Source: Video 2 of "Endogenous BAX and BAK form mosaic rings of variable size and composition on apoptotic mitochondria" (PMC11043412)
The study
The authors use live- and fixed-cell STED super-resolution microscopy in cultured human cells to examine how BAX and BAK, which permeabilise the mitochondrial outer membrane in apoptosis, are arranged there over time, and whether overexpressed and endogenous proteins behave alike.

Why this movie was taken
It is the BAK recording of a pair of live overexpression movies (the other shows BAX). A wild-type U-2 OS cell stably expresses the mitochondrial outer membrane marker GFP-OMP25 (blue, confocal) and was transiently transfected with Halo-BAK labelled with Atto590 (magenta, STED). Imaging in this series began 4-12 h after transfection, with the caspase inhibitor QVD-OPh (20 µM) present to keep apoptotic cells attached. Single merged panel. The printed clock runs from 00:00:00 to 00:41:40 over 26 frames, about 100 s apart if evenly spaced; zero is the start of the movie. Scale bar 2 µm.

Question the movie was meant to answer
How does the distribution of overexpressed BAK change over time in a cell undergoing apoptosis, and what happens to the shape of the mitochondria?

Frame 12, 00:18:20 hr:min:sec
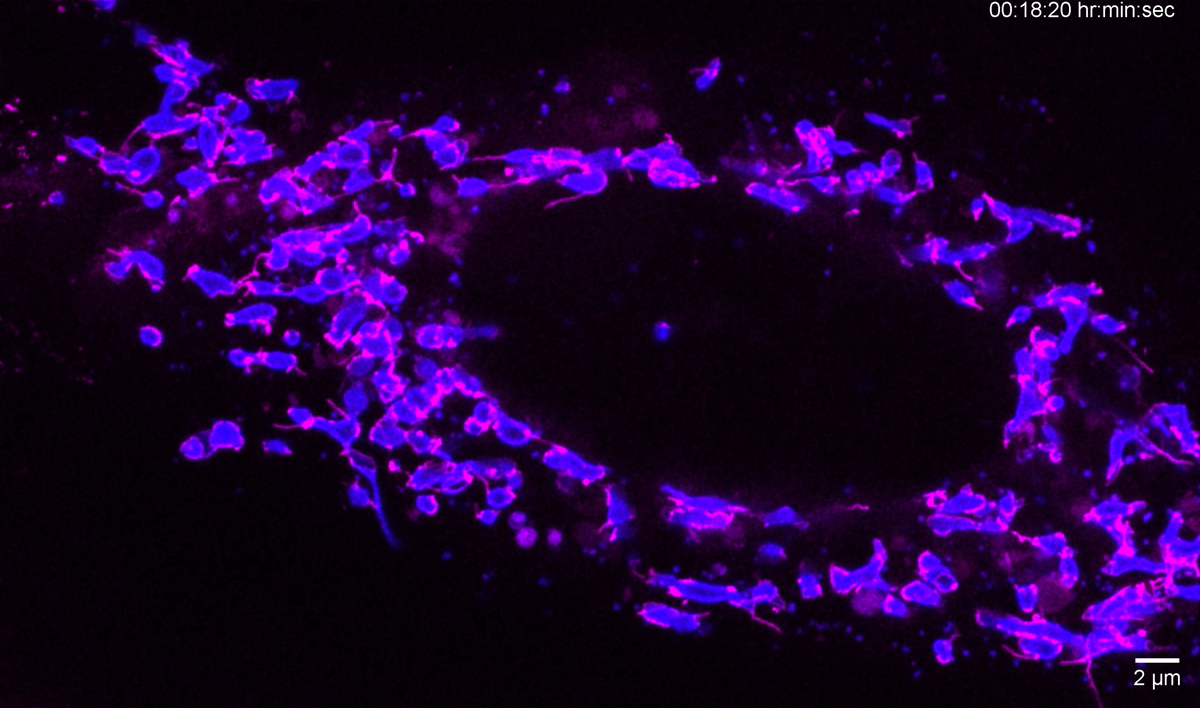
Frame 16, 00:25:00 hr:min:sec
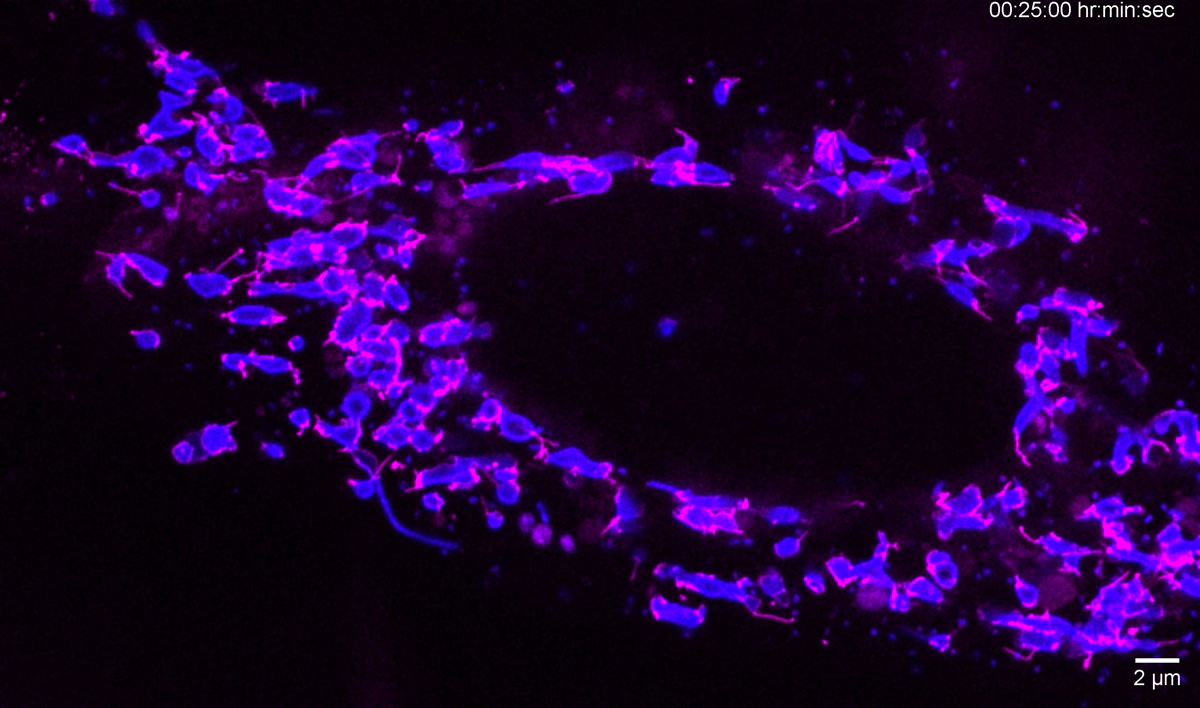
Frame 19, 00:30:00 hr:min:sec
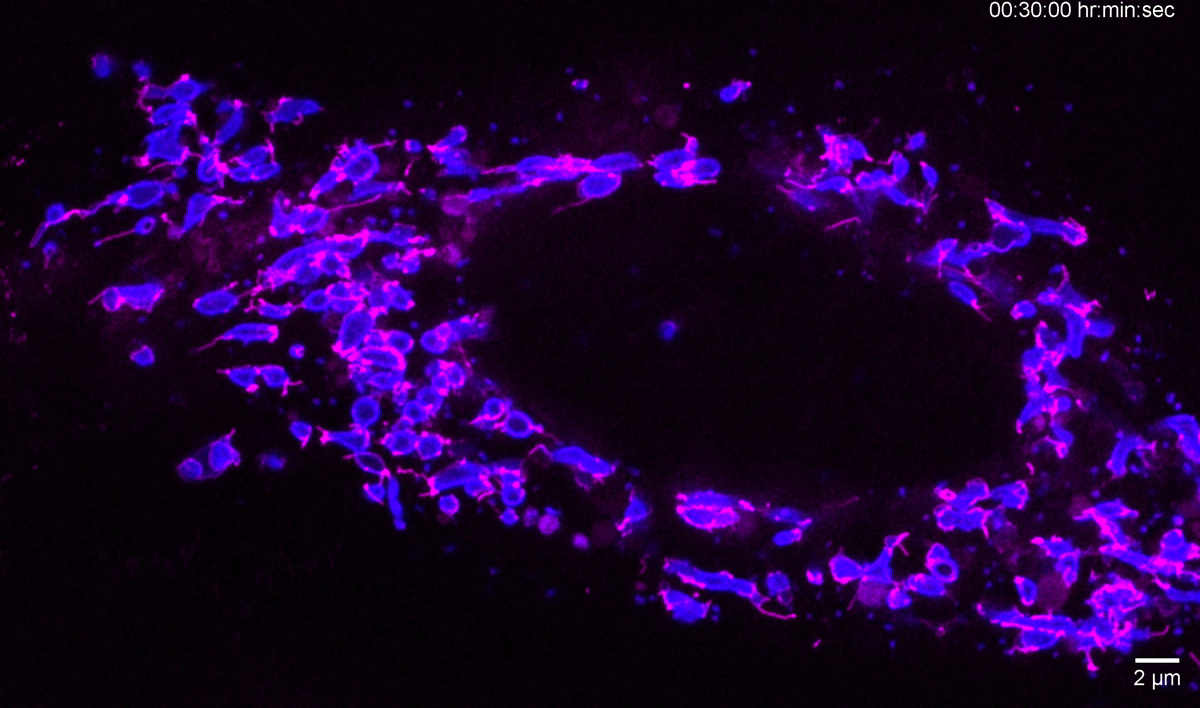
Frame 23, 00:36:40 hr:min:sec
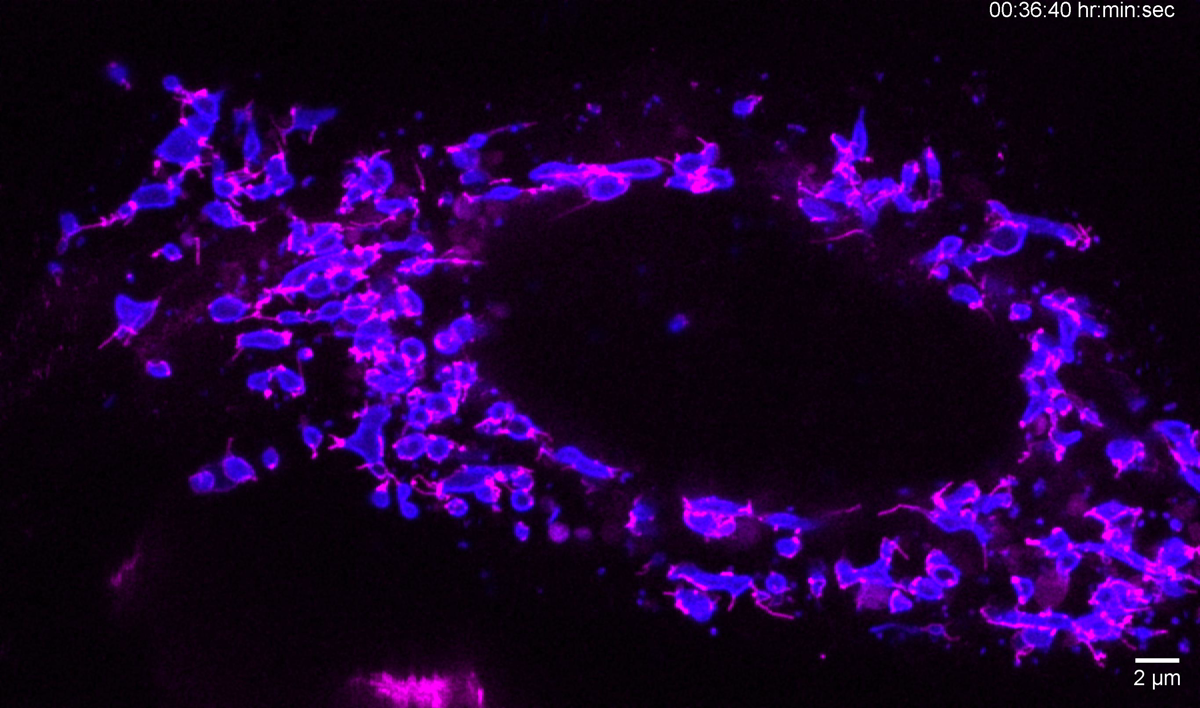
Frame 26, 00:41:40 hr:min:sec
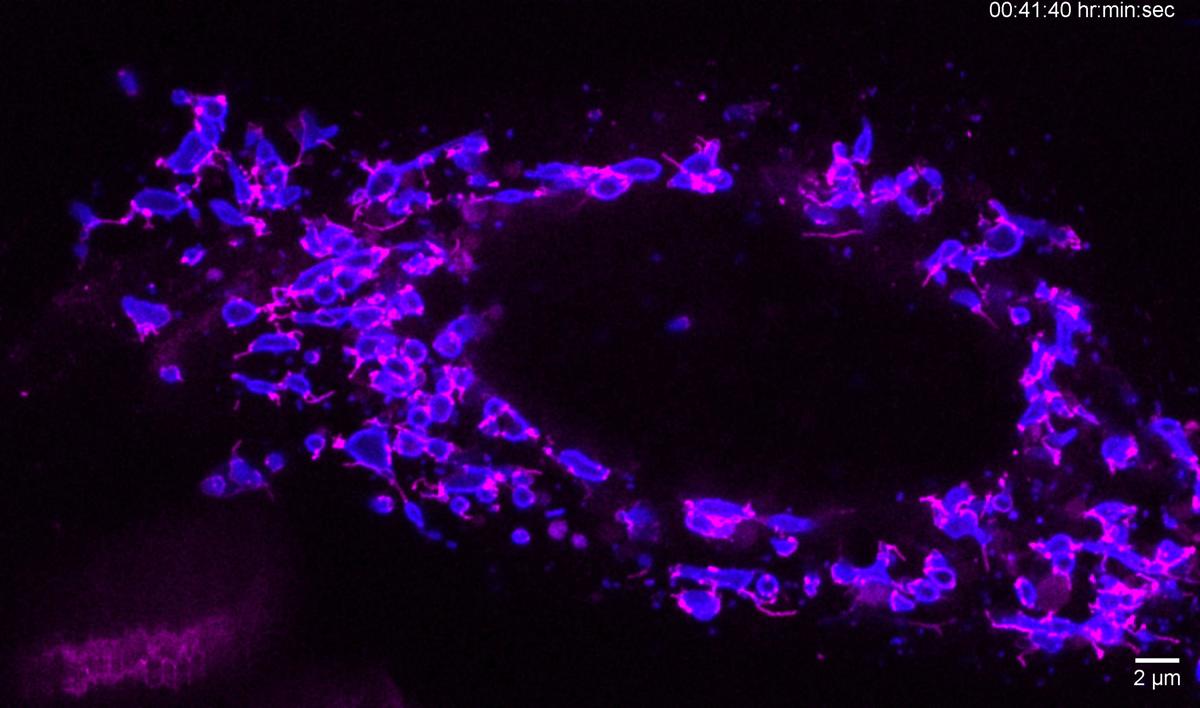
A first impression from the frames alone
One mitochondrion carries BAK-rich spikes and a broad BAK-poor OMP25 tube at the same time. Seen: the same body keeps a spiky BAK-rich edge while it sends out a wider OMP25-marked tube with little BAK (21-22), loses it, and sends another in much the same direction (25-26). Because both protrusion types share one outer membrane, expression level or time after activation cannot explain the difference. Inference: the membrane has become laterally segregated, with immobile BAK assemblies lining thin protrusions while BAK-free membrane flows into pulled tubes. This is a stronger internal comparison than comparing different mitochondria.

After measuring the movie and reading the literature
BAK-poor tubes grow beside BAK-rich spikes
In one dying cell, a rounded mitochondrion kept a rim of spikes rich in the death protein BAK and in three frames also showed a thin outer-membrane tube with little BAK, about as little as the bare side of the mitochondrion it left from.

What is untested comes first. This is one organelle in one overexpressing cell. No FRAP, no inert outer-membrane protein, no two-colour STED and no second live BAK movie exists here, so whether BAK is immobile, membrane flows, or anything pulls the tube cannot be answered. The one control available inside the movie, a tube caught at onset in frame 2, is split: its thin neck is BAK-rich, but its blue outer part reads at the edge like the later tubes (0.27 against 0.23-0.26). Mismatched optics therefore remain a live rival.

What is seen is solid but narrower than reported. As BAK is activated it leaves an even coat and gathers in spikes, clusters and rings. One rounded mitochondrion keeps a BAK-rich crown while an OMP25-marked tube stands out from it in frames 21, 22 and 25, is missing in 23, and is at most a nub in 24; frame 26 is an overlapped bridge. The tube's BAK/OMP25 ratio is about 0.25-0.29 against 0.95-1.9 in the spikes, in 3 of 3 frames.

Compared with the bare side of the same body at matched, unclipped blue level, the tube is the same in 2 of 3 frames (0.24 and 0.20; 0.26 and 0.24) and lower in 1 of 3 (0.23 and 0.49), where another body crowds the wall. So the simplest reading is that the tube inherits BAK-poor membrane left after BAK gathered elsewhere; special exclusion from the tube is not shown. The movie-wide low end of BAK/blue falls modestly, 0.28 to 0.18.

Two details are wrong or overstated. The tube is not measurably broader than spikes in the BAK channel. And thin structures form a continuum, not two classes. BAK-poor tubes occur on at least two other organelles. The argument that time and expression cannot explain the contrast needs crown and body to share one membrane; one rim carries both arcs in most frames, so this is likely but inferred.

The source paper reports the BAK-rich half as 'linkers' lacking outer-membrane signal; Fig. S1 adds rings only. I found no mention of the tubes. OMP25-marked thin tubes and BAK clustering are known. What is left is their coexistence on one mitochondrion: a new case of known behaviours.

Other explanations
1. Optics and focus: BAK in STED, OMP25 in confocal, so a thin OMP25-rich tube has a low BAK/OMP25 reading (about 0.22 as main cause). For: modes differ; blue part of the onset tube reads like late tubes; explains 'broad'. Against: spikes of similar BAK-channel width are BAK-bright; onset neck is BAK-rich. It cannot make the spikes BAK-rich.
2. BAK actively excluded from the tube beyond the wall, e.g. by curvature (about 0.10). For: f25, tube 0.23 against wall 0.49. Against: no difference in f21 and f22; f25 wall is crowded; equally thin spikes hold BAK.
3. Spikes and tube belong to overlapping mitochondria (about 0.10). For: multilobed, crowded, single plane. Against: high- and low-BAK arcs lie on one ringed rim in most frames.
4. Colour leak: residual red in the tube could be GFP leak or colour table. The BAX movie's blue has no red (R/B 0.00) but is another dye. It would make the tube poorer still, not create the contrast.
5. Bleaching or drift: comparisons are within frame; mean R 31.2 to 29.3. Excluded as cause.

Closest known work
Nearest: PMC11043412 (source, opened): same movie, BAK linkers without outer-membrane signal. Left as new: the BAK-poor OMP25 tube, and its presence with spikes on one mitochondrion.
PMC10998583 (opened, passages): force-driven thin tubules marked by tdTomato-Omp25 in COS-7, some outer membrane only. Same: thin OMP25 tubes. Differs: no BAK in the passages read.
PMC5302884 (opened, passages): Bak dimers aggregate in disordered clusters, lipids predicted to help. Same: clustering; no tubes seen in those passages.
PMC4755111 (opened, passages): BAX rings and clusters; ring interior lacks outer-membrane proteins. Other protein, no tubes in those passages.
PMC8901441 (opened; keywords protrusion, tubul, filament, linker: no match; abstract read): BAX/BAK pore growth.
PMC7478960 and PMC4904369 (search abstracts only): KIF5B-driven mitochondrial tubulation; dense Bak clusters.

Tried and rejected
Onset tube as a clean control: contradicted by the matched-edge test, so downgraded. Two discrete protrusion classes: continuum. Tube broader: BAK-channel widths overlap. Fixed red component in the blue display colour: the reading in a check was contaminated, probably by clock text; a cleaner crop gave R/B 0.00, so the unmixed values of a check are not used. First onset-tube traces missed or included clipped body. f20 and f21 'left tube' traces in a check missed the target. Small OMP25 puncta as a BAK-free floor: too variable (median 0.30-0.38).

